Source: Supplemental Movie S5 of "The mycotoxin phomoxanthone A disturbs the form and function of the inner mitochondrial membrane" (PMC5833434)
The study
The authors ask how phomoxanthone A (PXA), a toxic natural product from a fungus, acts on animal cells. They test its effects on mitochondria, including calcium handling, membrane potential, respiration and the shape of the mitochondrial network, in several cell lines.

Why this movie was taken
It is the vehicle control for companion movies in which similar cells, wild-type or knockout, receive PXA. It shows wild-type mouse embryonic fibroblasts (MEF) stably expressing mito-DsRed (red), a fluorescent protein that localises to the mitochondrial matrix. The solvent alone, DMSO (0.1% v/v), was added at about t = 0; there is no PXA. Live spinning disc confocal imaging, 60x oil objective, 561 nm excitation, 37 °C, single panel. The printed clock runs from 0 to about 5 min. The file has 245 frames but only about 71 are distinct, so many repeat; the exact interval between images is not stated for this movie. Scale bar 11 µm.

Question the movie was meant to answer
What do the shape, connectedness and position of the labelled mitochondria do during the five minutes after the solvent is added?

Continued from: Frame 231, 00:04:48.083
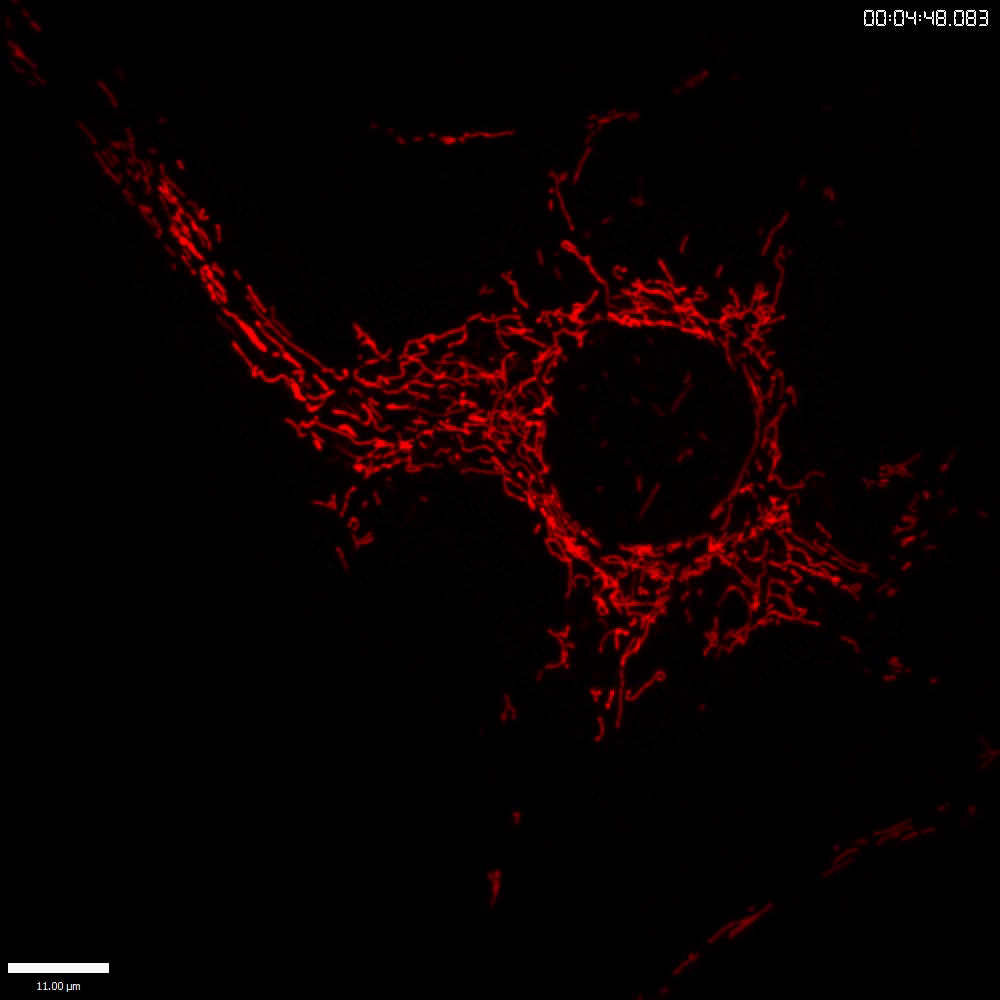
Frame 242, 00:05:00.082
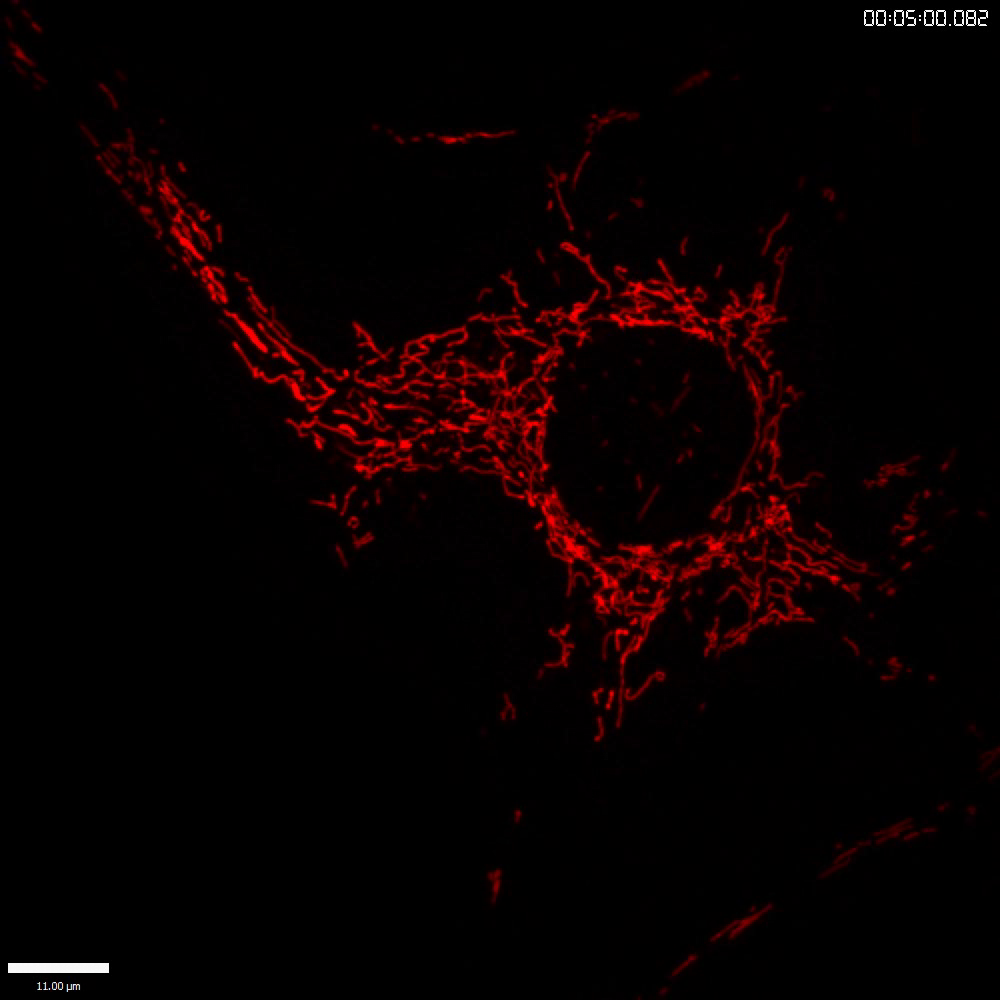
The fibroblast finishes five minutes in DMSO with no change of state: over these last 12 s, tubules only bend and slide locally, and the perinuclear cage and the aligned mitochondria in the long process hold their places. Below the nucleus, tubules in the dense patch shift over about a micron, probably under brief motor or cytoskeletal tugs.

Over the nucleus, the two rods that had met as a V stay apart, each still visible on its own, while the straight rod nearby stays sharp. This fits mitochondria that touched and released better than one mitochondrion tilting through the optical section. Near the base of the process, the small ring, already ring-shaped for minutes, loses its visible link to its forked partner. Division at the thinned neck would explain this, but so could a link leaving focus, and 12 s is too short to decide.

The rod above the mesh remains separate from its parent, and the far fragment stays parked. Mitochondria remain thin and tubular, so solvent and illumination still produce no network-wide fragmentation or swelling.

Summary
In this fibroblast, mitochondria form a connected tubular network. In mammalian cells generally, mitofusins and OPA1 join tubules, Drp1 divides them and motors move them along microtubules. The mito-DsRed label in the matrix shows shape and position, not membrane potential from moment to moment.

The cage around the nucleus and the mesh beside it keep their overall arrangement, while the aligned mitochondria in the long process keep their order but slide about 2 µm toward the cell body. Within the network, tubules bend and curl: an arc forms by 3:24 and is gone by 4:06, and a hooked end curls into a lasting ring. Several links give way at about 1:06–1:36, most clearly the side arm of a small forked mitochondrion, a likely division. Other mitochondria meet and part again: two in the branch above the nucleus (about 0:42–2:06), a rod and the cage's outer strand (from 2:12, with breaks, until about 4:30) and two rods over the nucleus (4:30–4:42). Between 2:00 and 2:36 a small fragment runs almost 4 µm toward the cell body and then nearly stops, probably a dynein-driven episode. Any fusion remains unproven. At 5:00 the tubules are still thin, with no swelling.

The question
After DMSO, the labelled mitochondria stay tubular and connected and keep their overall position around the nucleus; change is local and often reversible. Comparing 0:00 with 1:18, 2:42, 4:06 and 5:00 shows this clearly: short peripheral pieces present at the start do not become the dominant form. Tubule length per connected object falls only about 10% over the movie, which dimming may partly explain. The companion wild-type movie with PXA opens on this same cell, its mitochondria recognisable one by one; there the same measure falls by more than half within a minute. This movie therefore serves as a control within one cell. For gross shape and layout it answers the question clearly for this cell. For connectedness it answers only partly, because one optical section can hide links and a single matrix colour cannot show mixing. It contains one main cell and no clear pre-solvent baseline, so subtle shifts in fission or fusion rate could go unnoticed.

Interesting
1. The mitochondria of the long process creep inward together by about 2 µm, faster later (about 0.5 µm/min) than at first (about 0.15 µm/min), and several other peripheral groups move in by 1–3 µm while the cage shifts far less. Neighbouring cells' rows do not share the motion, so stage drift is unlikely. Actin flow, process retraction or slow transport could cause it. I am confident of the movement and unsure of the cause. Label the membrane, actin and microtubules, and inhibit myosin II or dynein.

2. In the row above the main cell, probably in a neighbour's process, a bead moves to the end of a thread and by 1:30 has become continuous with it, and stays so to 5:00. It is the best fusion candidate here, though stretching or a focus change could mimic it. Confidence is moderate to low; photoactivate the bead's matrix and look for spread, with z-stacks.

3. The pairs that meet and part may be transient fusions, as described in HeLa cells and MEFs (PMC3359327), or only contacts. Contiguous mitochondria can even share membrane potential without mixing matrix protein (PMC3981180). Confidence in the parting is moderate; photoactivated matrix protein with a potential dye would separate these.

4. A straight rod over the nucleus is sharp by about 1:00 and hardly moves through 5:00. It may be held against the nuclear envelope, perhaps in a groove. Confidence is low; image z-stacks with a lamin label.

